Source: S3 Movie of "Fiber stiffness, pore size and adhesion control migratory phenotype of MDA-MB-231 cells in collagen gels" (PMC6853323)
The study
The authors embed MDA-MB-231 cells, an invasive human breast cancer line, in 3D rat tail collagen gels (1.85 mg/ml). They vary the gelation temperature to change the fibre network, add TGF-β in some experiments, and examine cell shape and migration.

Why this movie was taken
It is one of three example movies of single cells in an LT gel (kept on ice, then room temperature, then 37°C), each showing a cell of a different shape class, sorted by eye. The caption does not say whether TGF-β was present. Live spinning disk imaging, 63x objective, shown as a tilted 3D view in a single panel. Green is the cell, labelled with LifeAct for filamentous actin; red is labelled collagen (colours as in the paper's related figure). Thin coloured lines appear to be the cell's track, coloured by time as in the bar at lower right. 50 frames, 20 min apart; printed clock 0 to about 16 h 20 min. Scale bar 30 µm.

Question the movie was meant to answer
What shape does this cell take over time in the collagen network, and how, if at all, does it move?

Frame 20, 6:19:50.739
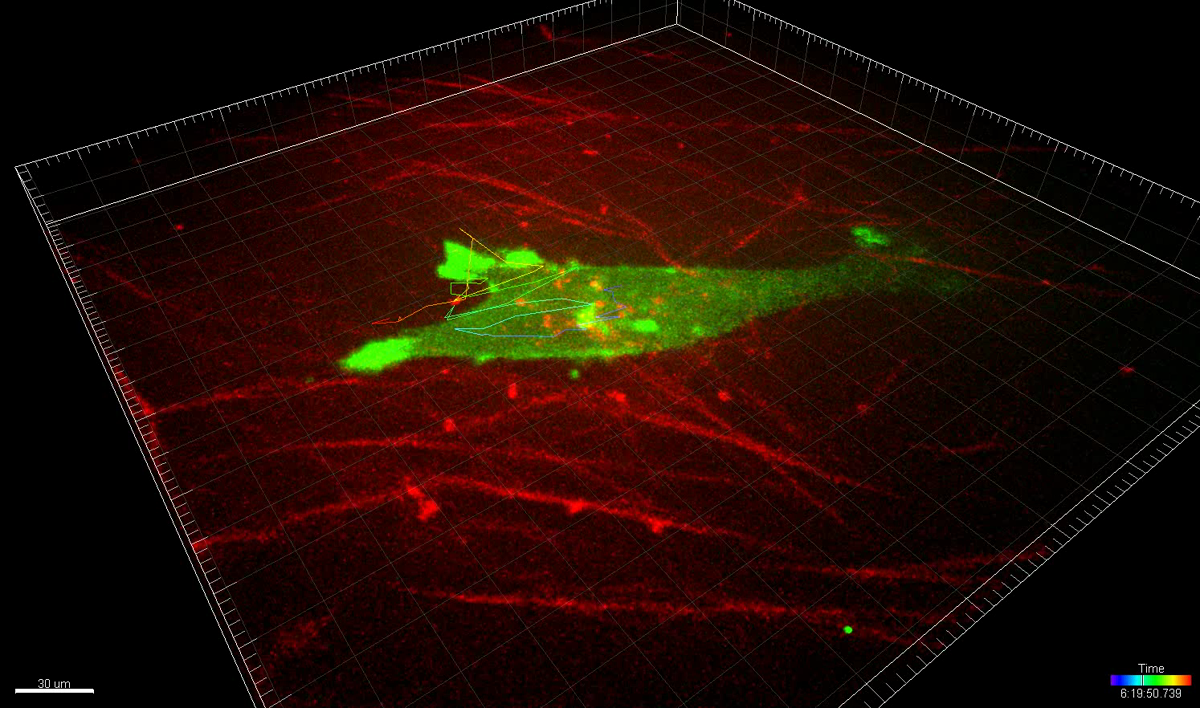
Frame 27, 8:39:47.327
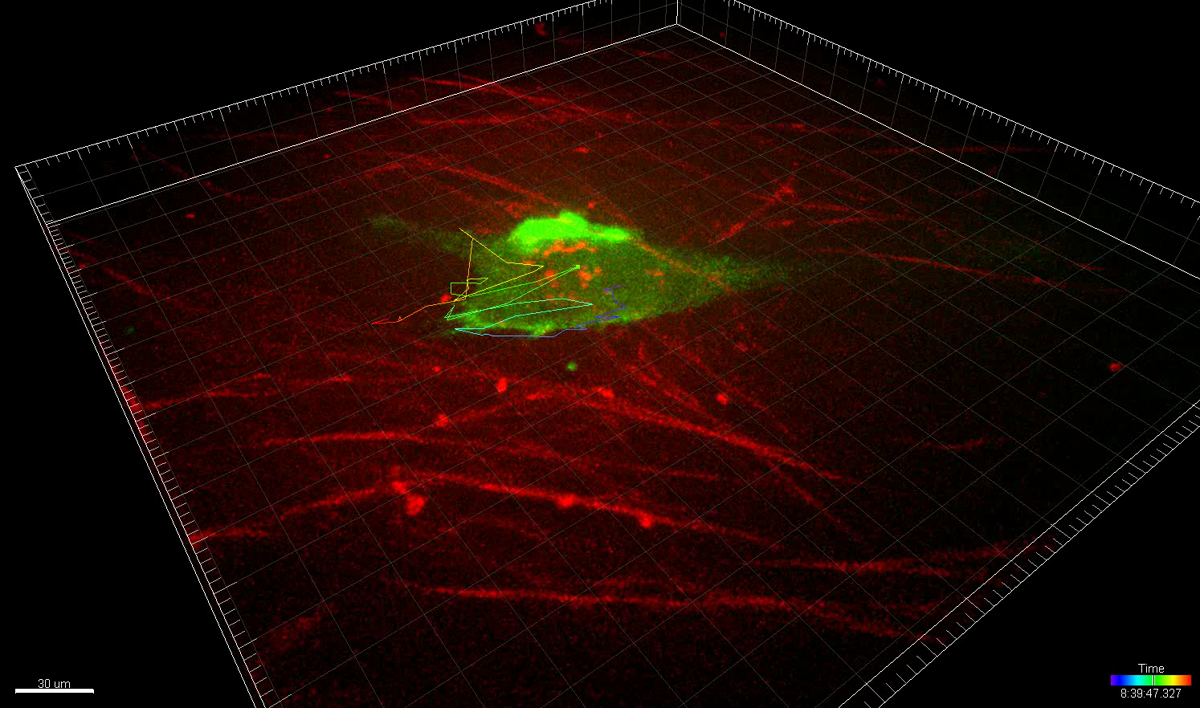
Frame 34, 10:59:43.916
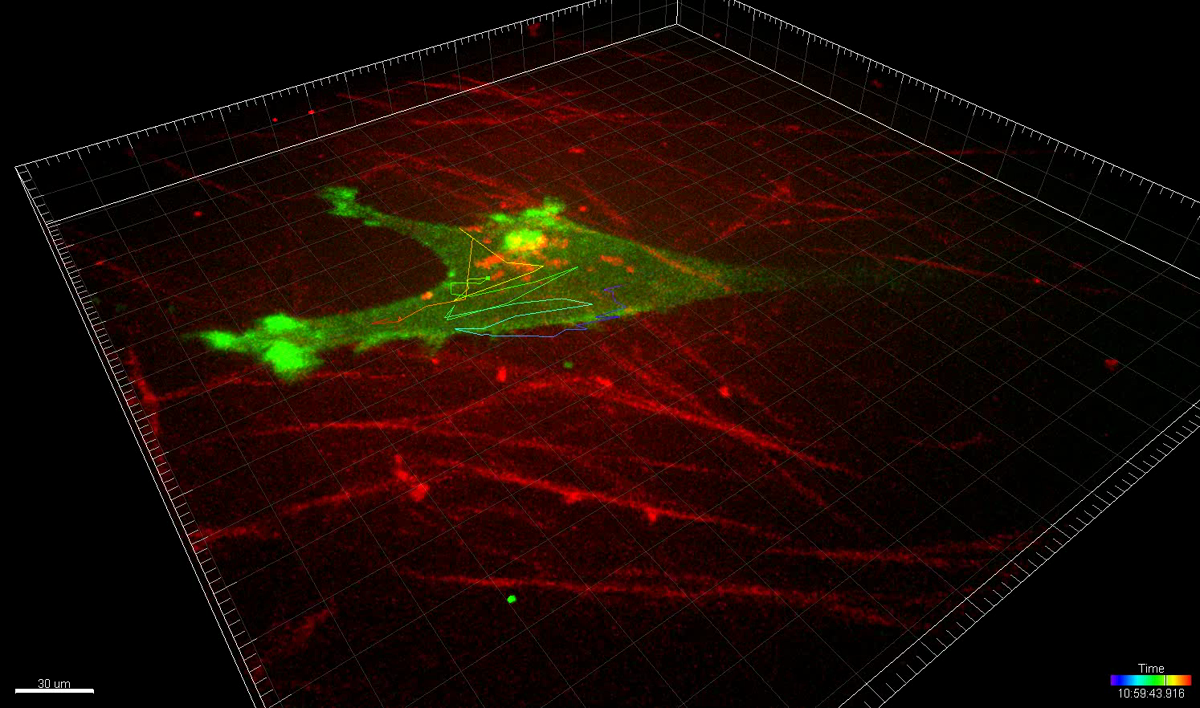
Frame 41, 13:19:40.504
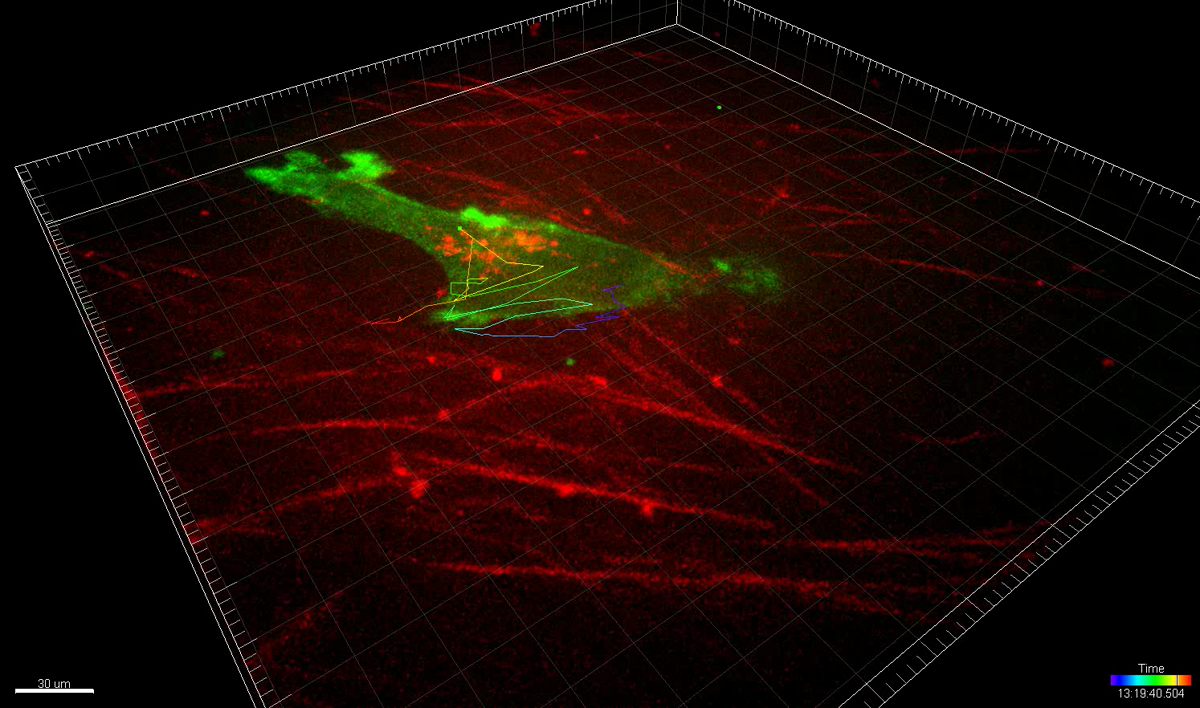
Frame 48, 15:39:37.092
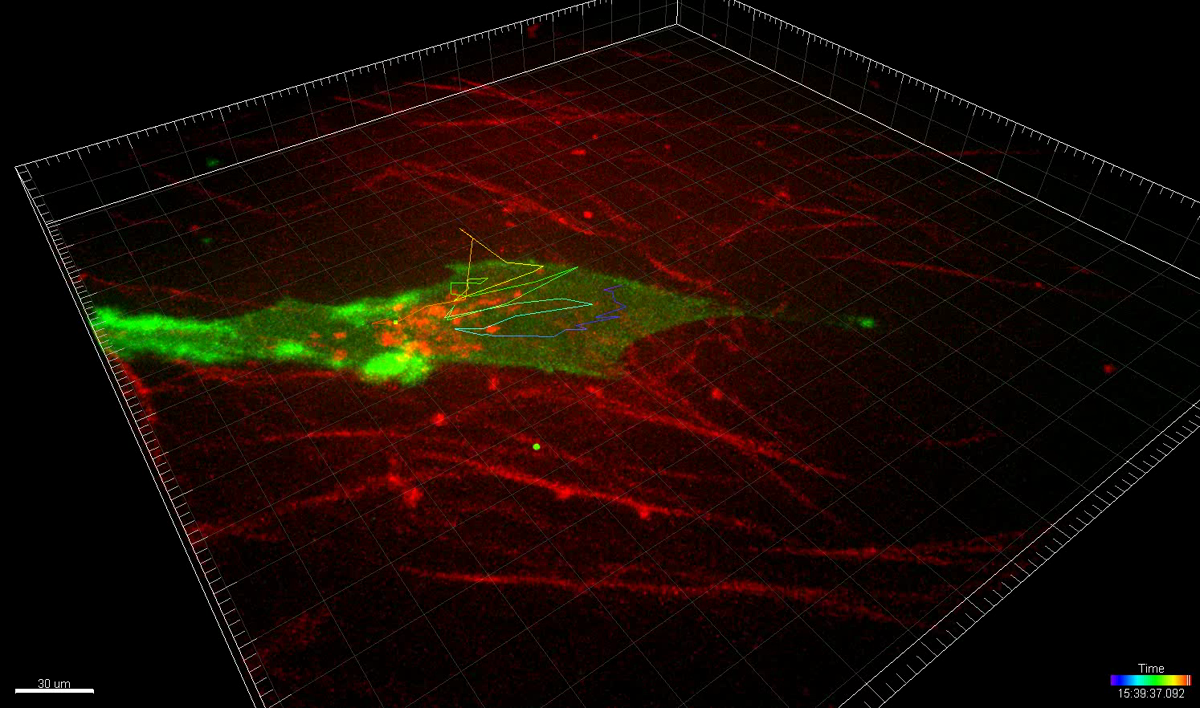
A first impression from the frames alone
Main arm extends and collapses in a roughly regular cycle of about 2 to 2.5 h, then stops cycling and holds. Seen: the arm is near the volume edge at about 5:20, 7:40, 9:40-10:00, 12:00 and 14:40. It is short or collapsed near 6:20 and 8:40, partly retracted near 10:40-11:00, and collapsed from 12:40 to 13:20. Four successive cycles therefore have similar spacing, after which the arm is held for more than 1.5 h. Inference: a relaxation oscillator could work here, in which tension or adhesion load builds with arm length until the tip slips, followed by a recovery time for actin or membrane. The last hold would then be a switch out of that regime. The notes describe cycling but not its regularity. Cautions: there are only four cycles, one retraction is partial, and the arm is cut off by the volume edge.

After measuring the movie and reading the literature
Cancer cell arm repeatedly extends, collapses; no clock
One breast cancer cell in a collagen gel pulled its long arm back deeply three times and partly once over 16 hours, but the timing was no more regular than clipped random motion would give.

This is one cell with four claimed cycles, and the tests the claim most needs cannot be run here: more elongated cells, a volume that holds the whole arm, faster sampling, and inhibitors.

What can be tested is whether the arm collapses and whether it does so regularly. The collapses are real. Tracking the tip in all 50 frames shows it reaching the edge of the imaged volume around frames 14-17, 23-25, 30-31, 37 and 45-50. It is deeply withdrawn three times, around frames 20, 27 and 39-42. The fourth claimed collapse, near frame 34, removes only about a third of the arm. The trace hardly depends on threshold, and frame 27, where the arm is gone, has normal background and body signal.

Regularity is not shown. Edge visits 6-8 frames apart look rhythmic, but past half-length the collapses are 140 and 220 minutes apart, and counting the shallow one gives 6, 8 and 4 frames. Clipped random traces are as regular in about one run in five for collapses and one in eight for extensions. Autocorrelation at 6-8 frames is unremarkable in three of four versions. The fourth, a threshold-free signal with the final hold left out, peaks at 140 minutes with p of 0.08-0.13, the best evidence for the claim. The same test almost always detects a tight oscillator but usually misses a loose one. A clock is therefore unlikely, while a weak preferred time scale remains open.

The slipping-tip oscillator is not supported. Time at the edge varies from one or two frames to at least six, and neither true length nor load is visible. Competition with a second arm, which I first favoured, also fails: the anticorrelation disappears when frames 38-43 are removed, and the second arm was large in one of four collapses. The final stay at the edge lasts about 100 minutes before the movie ends, as the red vesicle cluster moves toward the arm. The body following a committed arm is a guess from one event.

The other movies show an amoeboid and a round cell, neither a replicate. The paper mentions probing with pseudopods but reports no timing, and its figures plot tracks, shape classes and speeds. Long extending and retracting arms are known in breast cancer spheroids, and on-the-spot extension and retraction in fibroblasts; minutes-scale periodic contraction is known in matrix-embedded cells. What remains is a descriptive trace of ordinary pseudopod behaviour in one cell.

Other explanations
1. Relaxation oscillator with load-dependent tip slip, then a switch (the first reader's). About 0.06. For: edge-visit spacing; fastest retraction exceeds fastest extension. Against: 1 of 4 collapses partial, dwell at the edge 1-2 to at least 6 frames, no significant autocorrelation. Its key quantities, arm length at slip and load, cannot be measured here.
2. A noisy preferred time scale of 2-2.5 h of any cause. About 0.12. For: threshold-free peak 0.24 at 140 min. Against: p 0.08-0.13, lost when the hold is included (-0.02).
3. Competition with the upper-left arm. About 0.1, lowered. The overall anticorrelation (Spearman -0.43, circular p about 0.06) vanishes when f38-43 are left out (-0.11, p 0.58), and the upper arm was large in only 1 of 4 collapses: area 0, 0 and 235 px at f20, 27, 34 against 3841-8479 at f39-42. At most it describes one event.
4. Volume-edge clipping. It cannot make the collapses, which lie well inside the volume, but it makes peaks look equally high and hides peak timing and the hold. About 0.9 that it affects the regularity claim.
5. Bleaching, dropped frame or segmentation making the collapses. Under 0.05.

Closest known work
Nearest: PMC10605924 (opened, passages): MDA-MB-231BO and SCC9 spheroids in collagen; 30-100 µm arms extend and retract at about 21-25 µm/h. Same: long dynamic arms, related line, LifeAct. Differs: spheroids crossing basement membrane, no period; authors say single migrating cells lack these. What is left as new: only a descriptive trace of one single cell.
PMC2764386 (opened, passages): fibroblasts in 3D collagen extend and retract on the spot, 10-20 min sampling. Differs: cell type, no period.
PMC9395190 (opened, passages): periodic contraction-extension by autocorrelation in cell-derived matrix, periods about 5-11 min; stick-slip suggested. Differs: minutes, not hours.
PMC12392504 (opened, passages): model of MDA-MB-231 limit-cycle hopping on two-state micropatterns. Differs: whole-cell hopping on 2D patterns.
PMC8942371 (opened, passages): Rac1/RhoA in protrusion-retraction cycles, HT1080, with Rac1 perturbation in 3D collagen.
Starke et al. 2013 (melanoma extension-relaxation cycles in 3D collagen): seen only as a reference, not found, not read.

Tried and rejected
Arm mask area as cycle variable: extra small peaks. First interval-CV null: faulty, returned no observed CV, its zero p-values discarded; replaced in a check. 95% autocorrelation cutoff and its power in a check: returned NaN, replaced in a check. Arm competition: claimed in the first draft, withdrawn because it rests on f38-43. Frame 27 as dropout: rejected. Fibre drift by phase correlation: inconsistent values, up to about 24 px, not used; far below the deep collapses. Fixed-threshold vesicle centroid: too sparse late, replaced. S1/S2 long-axis extents: no comparable arm cycle by inspection, but late S1 values suffer from dimming.

